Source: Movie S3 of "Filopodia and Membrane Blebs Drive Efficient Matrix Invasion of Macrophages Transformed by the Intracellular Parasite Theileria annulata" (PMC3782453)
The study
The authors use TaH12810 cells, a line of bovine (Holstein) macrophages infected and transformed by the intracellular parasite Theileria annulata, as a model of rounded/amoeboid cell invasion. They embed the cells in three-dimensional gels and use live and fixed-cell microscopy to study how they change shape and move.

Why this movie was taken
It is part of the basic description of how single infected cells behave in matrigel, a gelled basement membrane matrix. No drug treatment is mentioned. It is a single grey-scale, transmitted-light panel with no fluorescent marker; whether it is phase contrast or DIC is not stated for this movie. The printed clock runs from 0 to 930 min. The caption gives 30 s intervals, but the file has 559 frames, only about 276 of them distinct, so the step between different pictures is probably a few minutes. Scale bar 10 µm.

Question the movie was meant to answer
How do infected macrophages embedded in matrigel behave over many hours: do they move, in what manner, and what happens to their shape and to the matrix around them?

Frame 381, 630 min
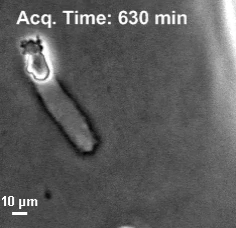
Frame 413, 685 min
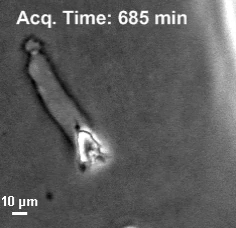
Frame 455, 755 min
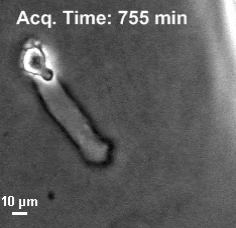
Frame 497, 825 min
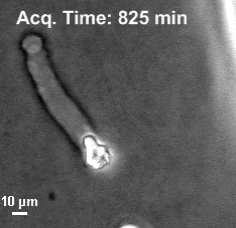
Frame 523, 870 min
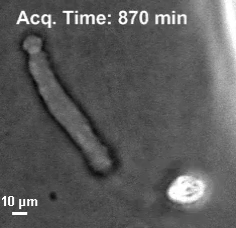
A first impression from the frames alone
The cell breaches the wall through a narrow neck and then opens a wider chamber beyond it. Seen: instead of moving the whole wall outward, the cell goes through a small notch (610 min), fills a dark, finger-bearing lobe beyond it (630-635 min) and leaves a bulb wider than its neck (685-715 min). The neck widens only slowly over later visits. Earlier growth gave smooth, blunt ends. Inference: repeated ramming may have compacted a stiff shell at the old end wall, so a narrow breach opens into softer gel. A lumen made only by local digestion at the front would not obviously need a persistent neck. The bottle shape is therefore a possible handle on the unresolved choice between compaction and proteolysis.

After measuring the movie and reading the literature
Tunnelling cell opens a side-pocket through a narrow pore
In one filmed case, a parasite-infected macrophage shuttling inside its own tunnel in a gel pushed through one point of the end wall, formed a small pocket beyond it and widened the narrow entrance over later visits; the shape resembles the pores and cavities the paper describes for its other, squeezing way of moving, and nothing measured shows that the wall had become hard.

No test of cause exists here: no inhibitor, matrix label or stiffness map. What follows is one cell, and 1 of the 2 ends of its tunnel.

An infected macrophage shuttles inside a tunnel in matrigel. The first reader saw the upper end change from a blunt wall to a bottle. This is real. A pinhole appears at about 575-585 min, a stub about 5 um wide remains by 605 min, a finger-bearing lobe fills it at 625-635 min, and a closed bulb stays from 640 min. The bulb is wider than its neck but not wider than the tunnel.

After five visits the neck measured 6.9, 8.1, 9.8, 11.1 and 13.8 um and the bulb 9.8 to 16.0 um. The neck was wider after 4 of 4 later visits and narrowed by 8-24% in 5 of 5 absences. Blurring the pictures makes the neck look wider, or narrower by at most 4%, so fading does not explain this. Against a purely local effect, the tunnel narrowed by 9-12% in the longest absence, and my two bulb measurements disagree. A slow focal or tilt change was not tested. I infer a partly elastic, partly lasting neck.

The first reader proposed a stiff shell made by ramming. Growth should then have slowed before the breach. It did not: tip advance was 0.028, 0.047, 0.064 and 0.069 um/min in successive periods to 600 min. The last two blunt visits gained about 1.3 and 1.7 um, less than the 3.0 um before them but within the usual range. This is not a stiffness measurement, so the shell is unsupported, not refuted.

The paper offers a simpler account. Its saltatory cells push a small lobe through a neck and leave cavities joined by pores of about a quarter cell diameter; Figures 2, 3 and 5 show it, with an actin and ERM ring at the neck. Tunnelling cells tend to switch to this mode. The bottle is probably one such step, unfinished: the cell backs out and later leaves by the other end. No other opened movie shows a neck revisited by the same cell (0 of 5); S2 has related lobes made by a cell from outside.

The paper uses this movie for tunnelling only, with stills from before the breach. PMC6175826 already shows staged, lasting widening by repeated protrusion in cancer cells. What remains new is the visit-by-visit record of one pore. Labelled matrix, protease inhibition and cell removal would decide between pushing, digestion and a hardened wall.

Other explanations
1. Stiff compacted shell with softer gel behind (first reader), about 12%. FOR: neck at the old wall position; dark rim; neck narrows more than the tunnel; gain at the last two blunt visits (about 1.3 and 1.7 um) was below the 3.0 um of the visit before. AGAINST: those gains lie within the earlier range of about 0.7-2.1 um; tip advance was 0.028, 0.047, 0.064, 0.069 um/min in 50-200, 200-350, 350-480 and 480-600 min, no stall. The tip rate is not a stiffness measurement, and the dark rim is a phase effect found round every lumen.
2. Digestion through a small hole, about 25% as an important contribution (compatible with the best explanation). FOR: the authors suggest degradation/engulfment for tunnelling cells; lasting widening. AGAINST: a ~10 um bulb within one visit of about 15 min; partial closing between visits. Not tested with inhibitors.
3. Neck set by the cell itself: the paper's actin/ERM ring at the neck (Figs 2C, 3A, 5F) could limit the hole without any special wall. About 30%, as part of the best explanation.
4. Pre-existing weak spot in the gel, about 15%; the pinhole appears only after many visits.
5. Optical artefact. Rejected for the bottle shape, which persists from 640 to 925 min in about 40 debris-registered pictures. Blur is rejected for the neck narrowing; slow tilt or focal-plane change remains about 20%.
These overlap and need not add up to 100%.

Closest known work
PMC3782453 (source, opened) is nearest: same cells and gel, pore plus cavity, filopodia with blebs, mode switching. It follows cells that pass through, not one that returns to the same pore.
PMC6175826 (opened, passages): cancer cells widen channels in stages with oscillating invadopodia, without proteases, in plastic gels; lasting channels and densified matrix. Differs in cell, gel, scale (2-3 um) and in having matrix label and inhibitors.
PMC2987823 (opened, passages): H7 infected macrophages use ROCK-dependent blebs in collagen and Matrigel; no tunnel or neck in the passages read.
Only search openings seen: PMC8394122 (non-proteolytic microspikes begin basement membrane penetration); PMC4222746 (reduced MMP9 activity goes with reduced Matrigel crossing in Theileria-infected macrophages, so digestion stays possible); PMC6414652 (matrix stretch and recoil in fibrous matrices).
Left as new: the visit-by-visit widening and partial closing of one pore at a tunnel end, in one cell.

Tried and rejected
Stall of the wall before the breach: not found; a first version kept almost no pictures because of a strict brightness limit, and an axis-based one had gaps. Dark rim as matrix density: rejected. Chamber wider than the tunnel: rejected. Bulb stable while the neck closes: narrowed, because two methods disagree about the bulb. One bulb value, 19.7 um, is a rim mis-pick. Fading or blur as the cause of neck narrowing: tested and rejected. S2 as a full repeat and S4 as a repeat: rejected.

